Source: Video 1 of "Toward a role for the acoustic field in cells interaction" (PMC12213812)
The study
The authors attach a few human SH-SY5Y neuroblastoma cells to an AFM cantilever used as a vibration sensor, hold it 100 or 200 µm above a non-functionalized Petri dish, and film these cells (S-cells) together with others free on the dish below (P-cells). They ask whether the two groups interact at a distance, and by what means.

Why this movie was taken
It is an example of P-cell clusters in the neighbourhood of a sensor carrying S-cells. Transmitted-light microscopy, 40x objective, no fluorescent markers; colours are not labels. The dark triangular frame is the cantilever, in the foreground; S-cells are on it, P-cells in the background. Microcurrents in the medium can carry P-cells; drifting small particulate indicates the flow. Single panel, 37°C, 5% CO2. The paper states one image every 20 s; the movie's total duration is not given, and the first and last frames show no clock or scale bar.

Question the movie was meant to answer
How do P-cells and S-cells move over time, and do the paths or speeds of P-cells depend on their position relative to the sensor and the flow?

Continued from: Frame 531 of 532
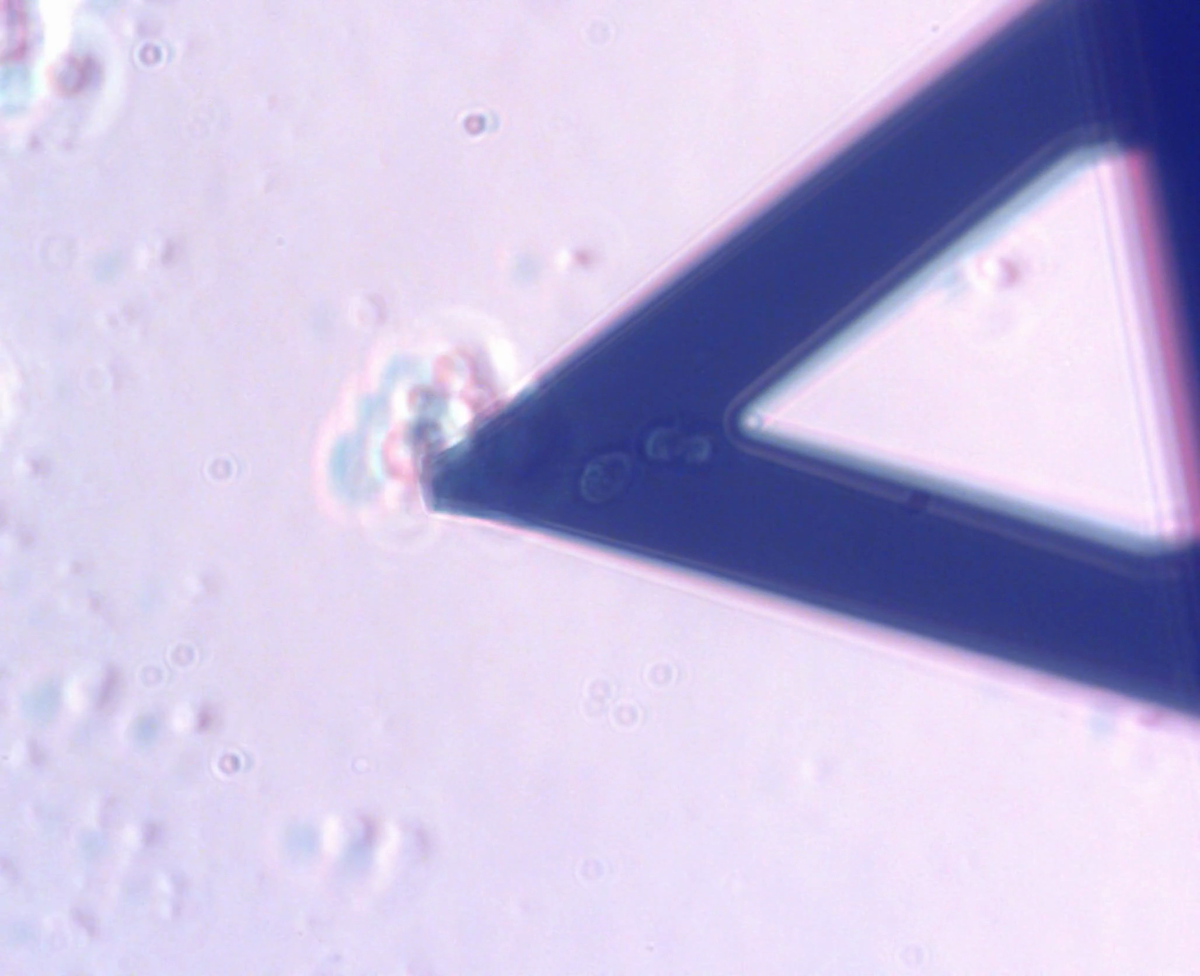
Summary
Weakly held SH-SY5Y cells share one pool of medium, and flow, adhesion and cell contacts together probably set their movement. Times assume the stated 20 s interval (about 3 h in all). In the first 16 min (to frame 49), rounded P-cell groups drift through, and some leave. One large P-cell picks up a small body on its rim (about frame 60), and by 30 min (frame 90) a multicellular cluster stops beside it; they form one aggregate. It then compacts, reopens and turns beside the sensor (63-102 min, frames 191-307), with repeated brief overlaps in projection. At about 105 min (frame 317), it swings onto the lower-arm P-cell, and the merged clump survives later moves intact. After further approaches and retreats, it lingers at the tip from about 157 to 177 min (frames 470-531). Its cells shift without separating, which fits rolling held by contacts, probably cadherin-based. The S-cells stay on the cantilever but remodel: the two end cells draw into one oval body by about frame 199, a thin strand ties it to the next cell (about 211-260), the other two join into a pair by about 302, and the oval parts from them by 393. No crawling front is visible in either group.

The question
The movie answers how the cells move, but only partly answers why. P-cells move in bursts with stalls and reversals, while S-cells change contacts, pivot and change shape in place. Flow clearly accompanies some P-cell travel: small bodies share their course in frames 239-269. At frames 260 and 469, free P-cells smear within one exposure while the sensor and stuck bodies stay sharp, and quick shifts follow, so brief pulses can move loose cells. At other times (312-317, parts of 468-531), the clump moves against nearby drift or lingers, so particles at those positions do not explain it. Closeness to the sensor gives no consistent effect: departures (223-251, 283-295, 418-431) follow approaches, although the final lingering leaves retention or attraction possible. One sensor, unknown particle depth and no cell-free cantilever, here or in the companion movie, prevent a causal answer. Projected overlap does not show contact.

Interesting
1. The S-cells remake their contacts while the cantilever moves by less than one pixel (frames 143, 204, 247, 303, 393, 475). A pair compacts, a strand stretches and disappears, and a short process comes and goes. Active tension and protrusion could cause this; SH-SY5Y cells are known to form fine membrane bridges (PMC5322400). Passive turning in flow is the alternative. I am confident of the rearrangement, not the cause. Compare untreated and blebbistatin-treated S-cells, with a membrane dye and without P-cells, under measured flow.

2. The aggregate takes in the lower-arm cell and stays together through repeated turns (frames 317-531). New adhesion could form within minutes. I am fairly sure of cohesion, but not of the molecule: in one SH-SY5Y knockout line, aggregation came with less N-cadherin (PMC10409706), and stickiness from dead-cell material is another possibility. Block N-cadherin or chelate calcium, add a viability dye and image in depth.

3. P-cells remain rounded, with no visible neurites or lamellipodia, over about 3 h. Poor matrix attachment, preference for cell-cell contact or declining health could explain this. I am moderately sure, because blur could hide thin processes. Compare laminin-coated and plain dishes with membrane and viability dyes.

